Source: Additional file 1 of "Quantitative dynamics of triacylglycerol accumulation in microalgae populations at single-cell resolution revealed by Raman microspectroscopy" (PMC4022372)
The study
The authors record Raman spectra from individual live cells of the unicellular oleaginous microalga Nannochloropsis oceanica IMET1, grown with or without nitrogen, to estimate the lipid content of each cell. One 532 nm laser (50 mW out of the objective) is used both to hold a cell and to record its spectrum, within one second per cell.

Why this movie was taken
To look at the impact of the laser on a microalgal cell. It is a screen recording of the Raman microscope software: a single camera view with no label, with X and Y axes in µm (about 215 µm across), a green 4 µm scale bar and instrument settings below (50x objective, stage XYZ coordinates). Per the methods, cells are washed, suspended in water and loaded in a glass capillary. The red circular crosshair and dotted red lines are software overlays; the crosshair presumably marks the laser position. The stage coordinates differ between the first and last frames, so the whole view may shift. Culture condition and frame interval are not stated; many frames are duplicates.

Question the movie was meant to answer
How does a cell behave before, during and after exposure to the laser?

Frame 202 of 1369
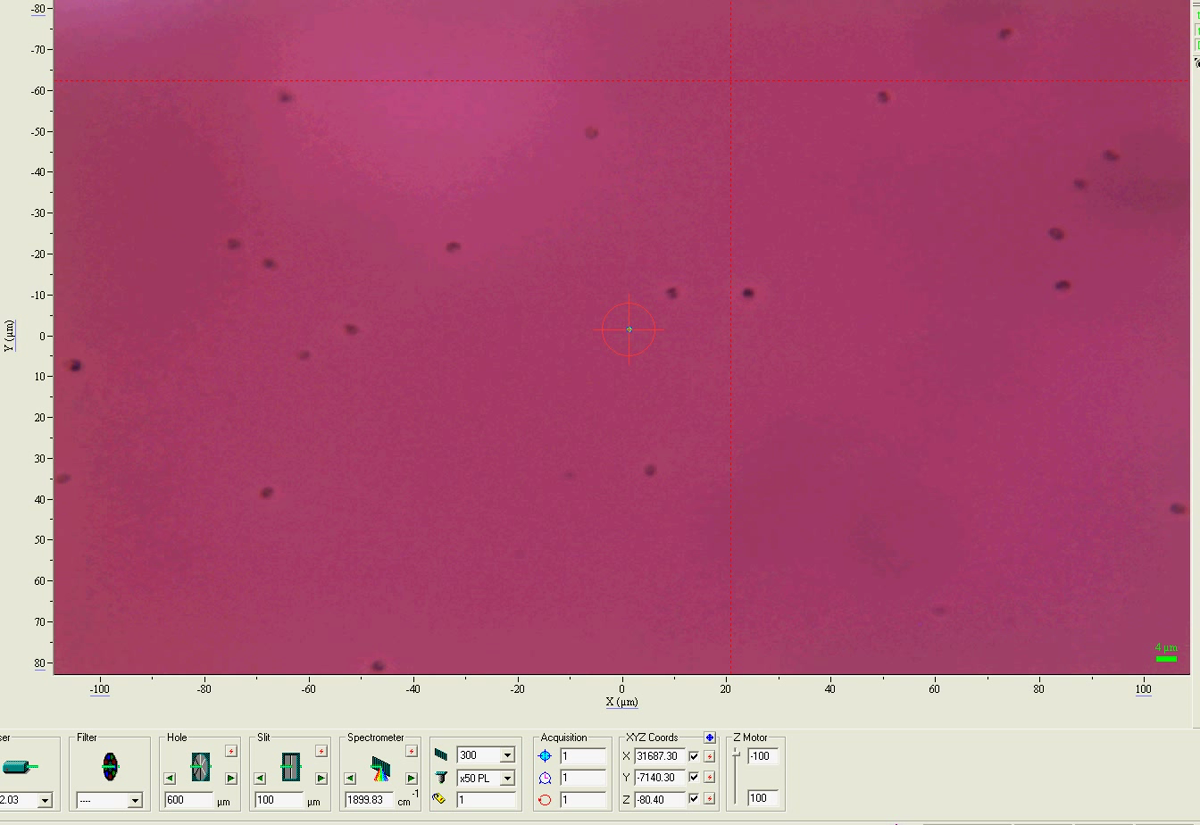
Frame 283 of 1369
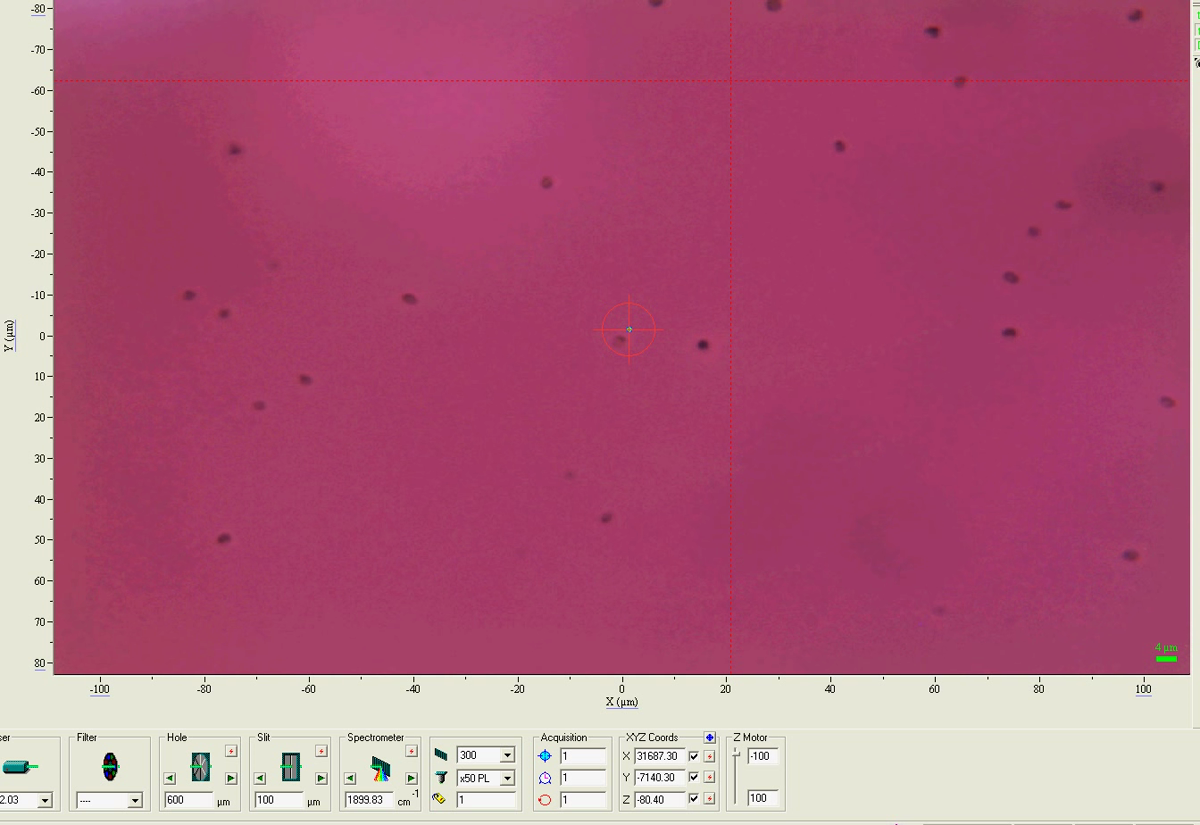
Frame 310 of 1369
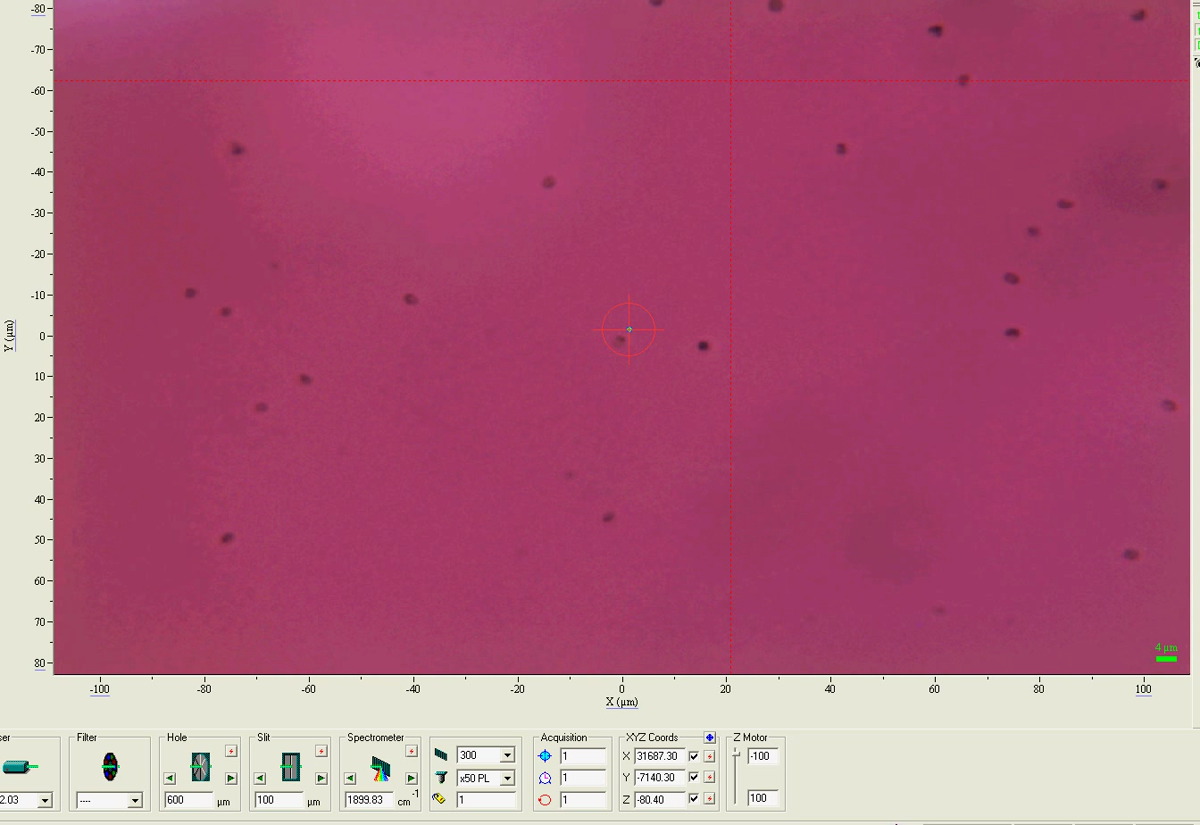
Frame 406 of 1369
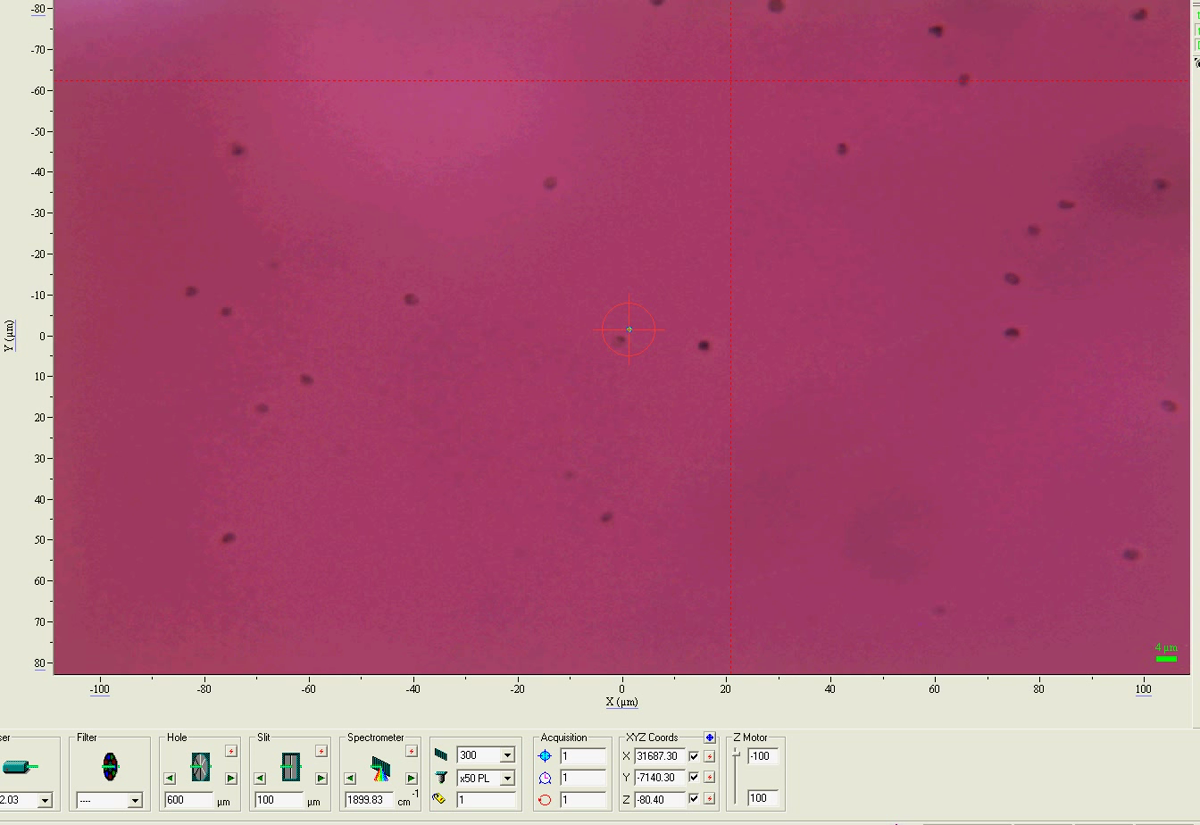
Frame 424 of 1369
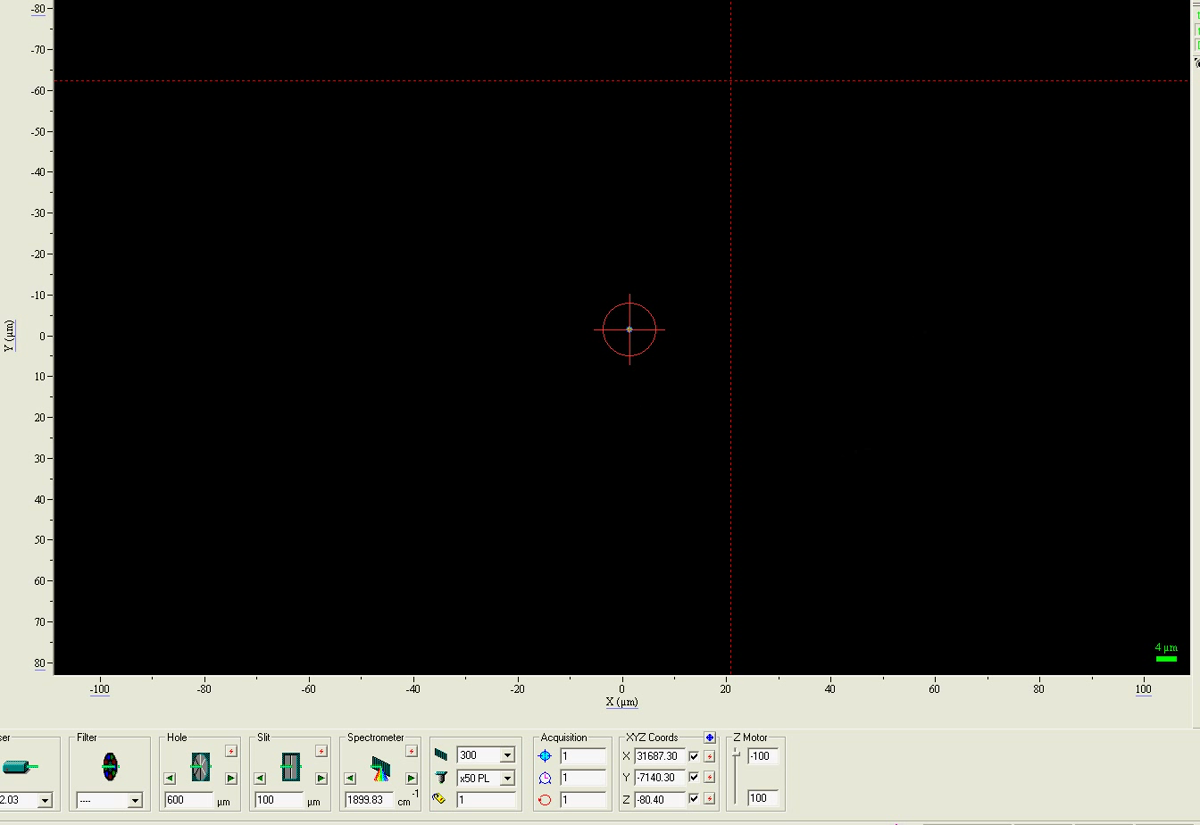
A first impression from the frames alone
A brief glow of about 1 µm on the cell decays at a fixed spot and never returns. Seen: a compact glow, strongest in the camera's long-wavelength channel, appears when a cell occupies this spot. It halves about every 15 frames and is gone by about frame 300, leaving the usual dark body. The spot is blank without a cell. Established: 532 nm light excites algal pigments, and algae photobleach in Raman beams. Inference: this is probably chlorophyll fluorescence bleaching, and it acts as a visible dose marker. If so, most pigment change happens before the view goes dark, so a spectrum taken later would describe an already altered cell. A dimmed beam or non-photochemical quenching could also lower the glow, and nothing here measures recovery.

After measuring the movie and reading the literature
Laser makes an alga glow, then it fades
The one algal cell moved into the green laser glows red for a short time and then goes dark, most likely because its light-absorbing pigments are bleached, which the same laboratory later described as a routine step before taking such spectra.

What could not be tested comes first. The movie holds one exposed cell, no power log, no emission spectrum and no verified re-exposure after a dark rest. Bleaching as the cause is therefore an inference from one event.

The observation itself is right. A single Nannochloropsis cell is moved by the stage into the laser, and a compact red spot about 1.1 µm across lights up on it, 3-4 µm from the crosshair. Nothing is there without a cell, before or after. The glow fades to the ordinary dark body by about frame 300, with a half-life of 14.5 file frames from frame 232, while the one neighbour measured does not change. Two cautions: the camera refreshes about every nine file frames, and frame 223 is a mixed exposure, so the initial brightness is unusable.

Algae excited at 532 nm emit red chlorophyll fluorescence and bleach; that is established. Could the beam simply have been dimmed? Position gives a partial test. Across the dark interval, 12 of 12 matched unexposed cells shifted 6.6-16.6 px, while the exposed cell came back to within 1-3 px of its spot. This suggests that it was still held after the glow had gone. The test is weaker than it looks: the cell hardly drifted before exposure either, 5 of 19 other objects barely moved during frames 241-421, the picture is displaced while the view is restored, and the cell follows the stage at 862-877. It did drift 40 px later, so it was not permanently stuck. Bleaching or photodamage remains the best account, at about 80%; reversible quenching and dimming stay open.

A lasting loss of colour is not established: the green-channel drop partly reverses late in the movie. The displayed spectra lack evident carotenoid bands, which fits bleaching but is weak evidence. That the spectrum came from an already altered cell is likely here; a dose marker is untested.

The paper does not mention the glow. It gives one second for capture and measurement, reports no loss of activity, and contrasts itself with a study needing 120 s of photobleaching. Figures 1, 2, 4 and Additional file 3 do not show it. The phenomenon is known: the same laboratory later quenched N. oceanica with the 532 nm laser before acquisition until fluorescence was undetectable, described Chlamydomonas as 'trapped, photobleached and measured', and pigment bleaching in algal Raman was reported in 2010. The finding is real and ordinary. Its remaining value is a camera record of one such event.

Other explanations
Reversible quenching (non-photochemical quenching or another fast state change) as the main cause: about 8%. For: decay alone cannot separate it, and no verified re-exposure exists. Against: the glow fades fully, and none is seen at 775-859.
Beam dimmed or blocked during the fade: about 7%. For: no power log; the cell barely drifted before the beam and 5 of 19 other objects barely moved at 241-421. Against: 12 of 12 matched cells shift across the dark interval while this one is back at its spot. A moderate dimming that still traps is not excluded.
Cell turning its chloroplast out of the focus or leaving the focal plane: about 4%. For: the body changes appearance during the fade. Against: smooth monotonic decay at one place.
Reflection or compression ghost: about 1%. Against: blank without a cell, fades over about 11 successive images, away from overlay lines.

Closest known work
Nearest: PMC8406334 (passage read), same group, includes N. oceanica: 'prior to Raman signal acquisition, the cell was quenched with a 532-nm laser until the signal of fluorescent and resonantly enhanced biomolecules was no longer detectable.' Same species, laser colour, capillary and outcome. Differs: 100 mW, a stated method step in 2021, no camera time course in the passage read. What is left as new is only a camera record of one such event in the 2014 movie.
PMC5693592 (passages read): Chlamydomonas, 'trapped, photobleached and measured by a 532 nm laser', 25 mW.
PMC10082982 (passages read): same wording, Cyclotella cryptica.
PMC3231231 (passages read): monotonic loss of fluorescence background by pigment bleaching under 785 nm, possible irreversible photosystem damage, and cites Huang et al. 2010 (not opened) for a similar trend with green excitation.
PMC3167842 (passages read): 532 nm dwell of seconds exponentially bleaches the Raman signal in Haematococcus.
PMC5881070 (passages read): 532 nm effects on bacterial growth.
PMC7327537 (search opening only): chlorophyll photobleaching in isolated LHCII.

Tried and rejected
Frame blending as the source of the glow: rejected, but it makes frame 223 unusable as a starting amplitude.
Glow at the spot without a cell: none.
Dimmed beam: weakened, not excluded; the position test has four points against it, listed under best explanation.
Hold during the fade: not decisive, since 5 of 19 other objects moved no more than 0.2 px in x.
Recovery at 745-859: no glow, but beam state unknown.
Lasting loss of absorbance: not established. Green darkness falls from about 33 to about 17 (frames 1057-1168) and red from about 28 to 23, green/red ratio about 0.65 against 0.74-1.28 in 12 matched unexposed cells; but green is 27 at 901 and 934 and 22-26 at 1249-1369, and focus and crosshair overlap interfere.
A 70-spot drift median of zero came from fixed image texture; replaced by objects that moved with the stage, of which some at the image edge are also doubtful.
Carotenoid band loss over time: cannot be tested, only finished spectra are displayed.

